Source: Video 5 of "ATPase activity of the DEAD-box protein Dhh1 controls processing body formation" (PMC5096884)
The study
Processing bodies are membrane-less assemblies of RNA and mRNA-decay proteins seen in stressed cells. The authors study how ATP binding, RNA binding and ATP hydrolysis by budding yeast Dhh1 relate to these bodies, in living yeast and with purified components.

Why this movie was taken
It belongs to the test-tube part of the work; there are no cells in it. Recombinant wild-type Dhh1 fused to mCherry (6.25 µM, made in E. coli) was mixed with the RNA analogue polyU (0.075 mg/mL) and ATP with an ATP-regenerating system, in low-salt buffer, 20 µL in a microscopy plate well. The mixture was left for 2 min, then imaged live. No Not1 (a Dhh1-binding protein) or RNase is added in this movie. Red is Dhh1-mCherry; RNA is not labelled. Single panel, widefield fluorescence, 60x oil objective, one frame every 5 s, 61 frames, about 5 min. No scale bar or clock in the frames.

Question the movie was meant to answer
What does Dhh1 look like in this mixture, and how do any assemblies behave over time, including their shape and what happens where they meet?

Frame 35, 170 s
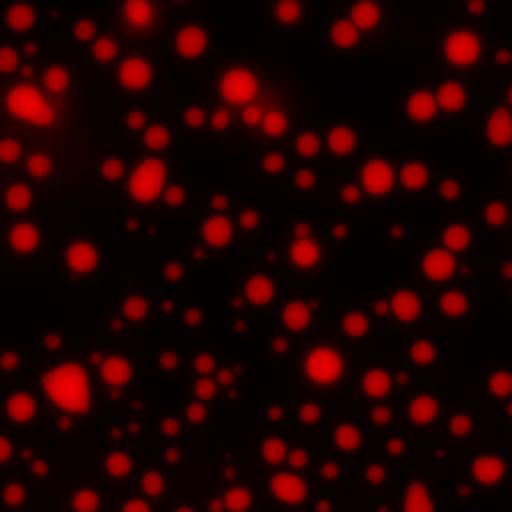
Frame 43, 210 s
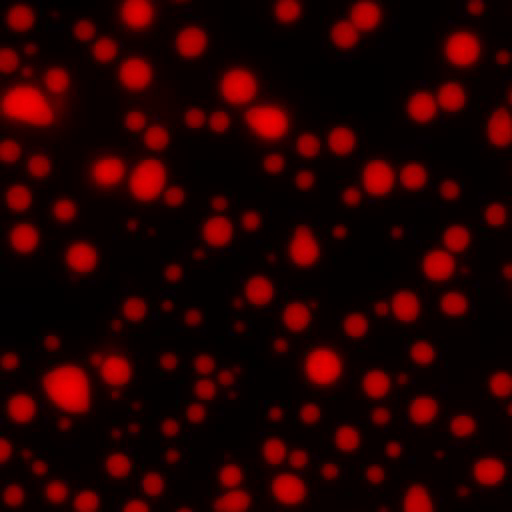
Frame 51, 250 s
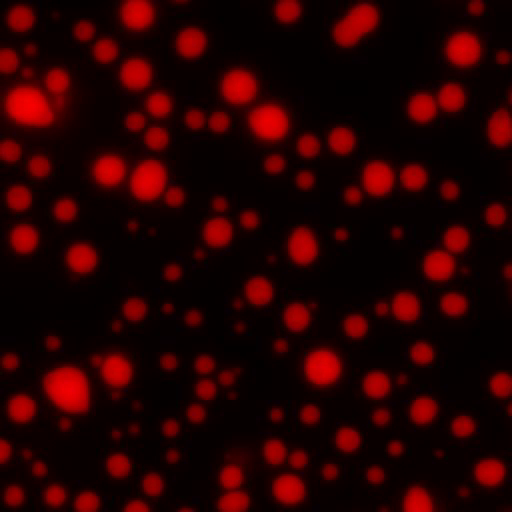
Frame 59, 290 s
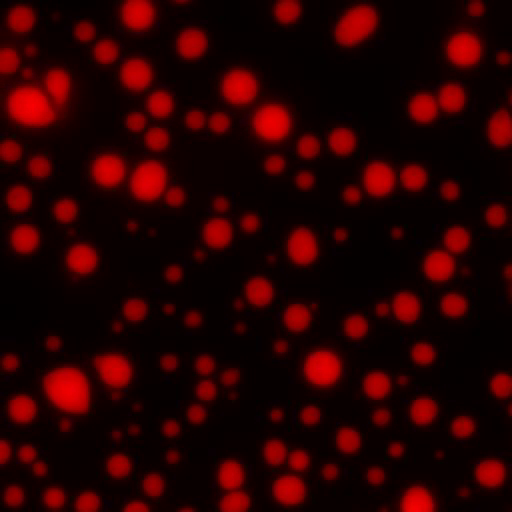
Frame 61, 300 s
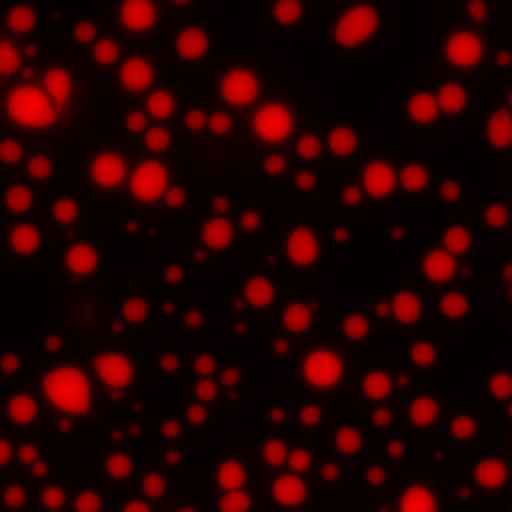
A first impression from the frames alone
Two large droplets face each other across a straight, narrow dark slit and do not fuse. Seen: from about 255 s the flank of the large body and the facing side of the new teardrop are both nearly straight and parallel. A thin dark lane separates them, and it stays open and keeps roughly its shape to 300 s. Elsewhere, unfused neighbours meet as two convex curves. Known: a flattened film between liquid drops forms when they press together or are held close, and it normally thins until it ruptures. Inference: a stabilised buffer film, charge or an interfacial layer of RNA or protein, or pinned contact lines may keep the two apart. A simpler possibility is that the large body's straight flank is left over from its own 105-150 s fusion, and the teardrop's tail only happened to form alongside it. The notes record a boundary but not its flat, matching shape.

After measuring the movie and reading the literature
Straight gap between droplets is fusion leftover
The straight dark gap between two Dhh1 droplets is real, but one side was already straight from that droplet's own earlier slow fusion and the gap was still narrowing when the movie ended, so a barrier to fusion is not needed to explain it.

No z-stack, RNA label or longer recording exists for this event, so whether the two droplets touch, or carry a thin layer between them, cannot be tested. What follows concerns one slit in one movie.

Dhh1-mCherry and polyU form droplets that sit on the plate, hardly move, and fuse slowly. The first reader saw two large droplets at upper left facing each other across a straight dark lane from 255 s, and offered two readings: a barrier, or a straight side left over from earlier fusion. The second is better supported.

The lane is real and open to 300 s. It narrows by 19% between 255 and 300 s by edge position, or 53% by fixed brightness contours, which blur exaggerates. Its remaining brightness matches the summed blur of the two bodies, so plain buffer suffices.

The body's side was straight first. The body fused with a smaller neighbour from about 125 s, and this flank went from concave to straight between 150 and 200 s, depending on the measure, at least 55 s before the teardrop formed. Two of two flanks without a close neighbour, on two bodies, followed the same concave, straight, convex course. From 275 s the slit flank grew more convex as its neighbour came nearer, which is opposite to pressing.

Some results go against this reading. By edge position the flank is flat at 255-270 s, as the reader said. It stayed straight longer than either control. Closing slows after 275 s. These leave a small place for a barrier.

The teardrop has its own history. A blurred object lay beside the body for minutes, brightened, and joined the upper-right droplet at 255-260 s. I infer a droplet settling from above.

Not fusing is ordinary here. Of 31 close pairs found automatically, 11 were unfused at the end. The slit pair had been close for 85 s; 4 of the other 10 unfused pairs had waited longer, and so had 3 of 9 pairs that ended by apparently fusing. The top pair waited about 230 s and then merged.

None of 24 close pairs viewed in Videos 6-8 shows a straight slit, but those older, rounder droplets are a weak test. The paper reports fusion, deformation and rounding for this movie and does not mention the slit. Later work on the same system measured fusion times and found some arrested droplets. What remains is one striking shape, most simply explained as slow fusion caught before contact.

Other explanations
1. A stabilised flattened film (charge, RNA or protein layer, trapped buffer) holds the droplets apart: about 7%. For: the slit flank stayed straight longer than the two control flanks and is flat at 255-270 s by steepest edge; closing slows after 275 s; no fusion for 45 s. Against: straight before the neighbour came; becomes more convex, not flatter, from 275 to 300 s as the neighbour nears; visible gap 4-10 px by the measure used, roughly 0.4-1 um if the video is unscaled (6.5 um camera pixel over 60x; inference), far wider than a draining film; other pairs wait as long.
2. The droplets lie at different heights or already touch out of focus: about 10%. For: the tail was out of focus, it stays dimmer than its parent, and level-110 contours join after 285 s (inferred from failed fits). Against: both main bodies look sharp, and the lane level equals summed blur tails. Untested without a z-stack.
3. Compression or display makes the slit: about 2%. Against: present in 10 consecutive frames, many pixels wide, smooth trends.
4. The landed droplet's tail was guided by the existing flank: compatible with the best explanation, not tested.

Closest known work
Nearest: PMC9156751 (passages opened): Dhh1/ATP/RNA droplets fuse and relax with measured fusion times, longer at low Dhh1/polyU ratio, and some droplets are arrested. Same system and slow relaxation. Left as new: only the description of one straight slit, without a mechanism.
PMC6366900 (passages opened): infers that Pat1 makes Dhh1 droplets more prone to fuse. No slit in the passages read.
PMC11788481 (passages opened): simulations of why condensates stay as many droplets. No flat interface in the passages read.
PMC11243323 (passages opened): a viscous drop rests about 25 s at an oil-water interface without deforming, then merges; millimetre-scale, not biological.
PMC11053090 (passages opened): surface charge matters for stability against coalescence; bears on rival 1 only.
PMC8514506 (search opening only): condensate fusion as viscoelastic relaxation.

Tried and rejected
Strong closing of the slit as first measured (53%) was narrowed to 19-53% after a less blur-sensitive measure. 'Mildly convex throughout' was withdrawn: by steepest edge the flank is flat at 255-270 s. Lane brightness as a sign of material: explained by blur tails. Lack of fusion as unusual: not supported by the census. In the census, ended tracks are not all fusions (20 of 31 ended, some by lost tracking; the pair at (73,399)/(64,421) is counted among the 9 but looks like a tracking error). Level-110 fits after 285 s and noisy teardrop fits before 255 s were not used. Scale is not given, so lengths stay in pixels.

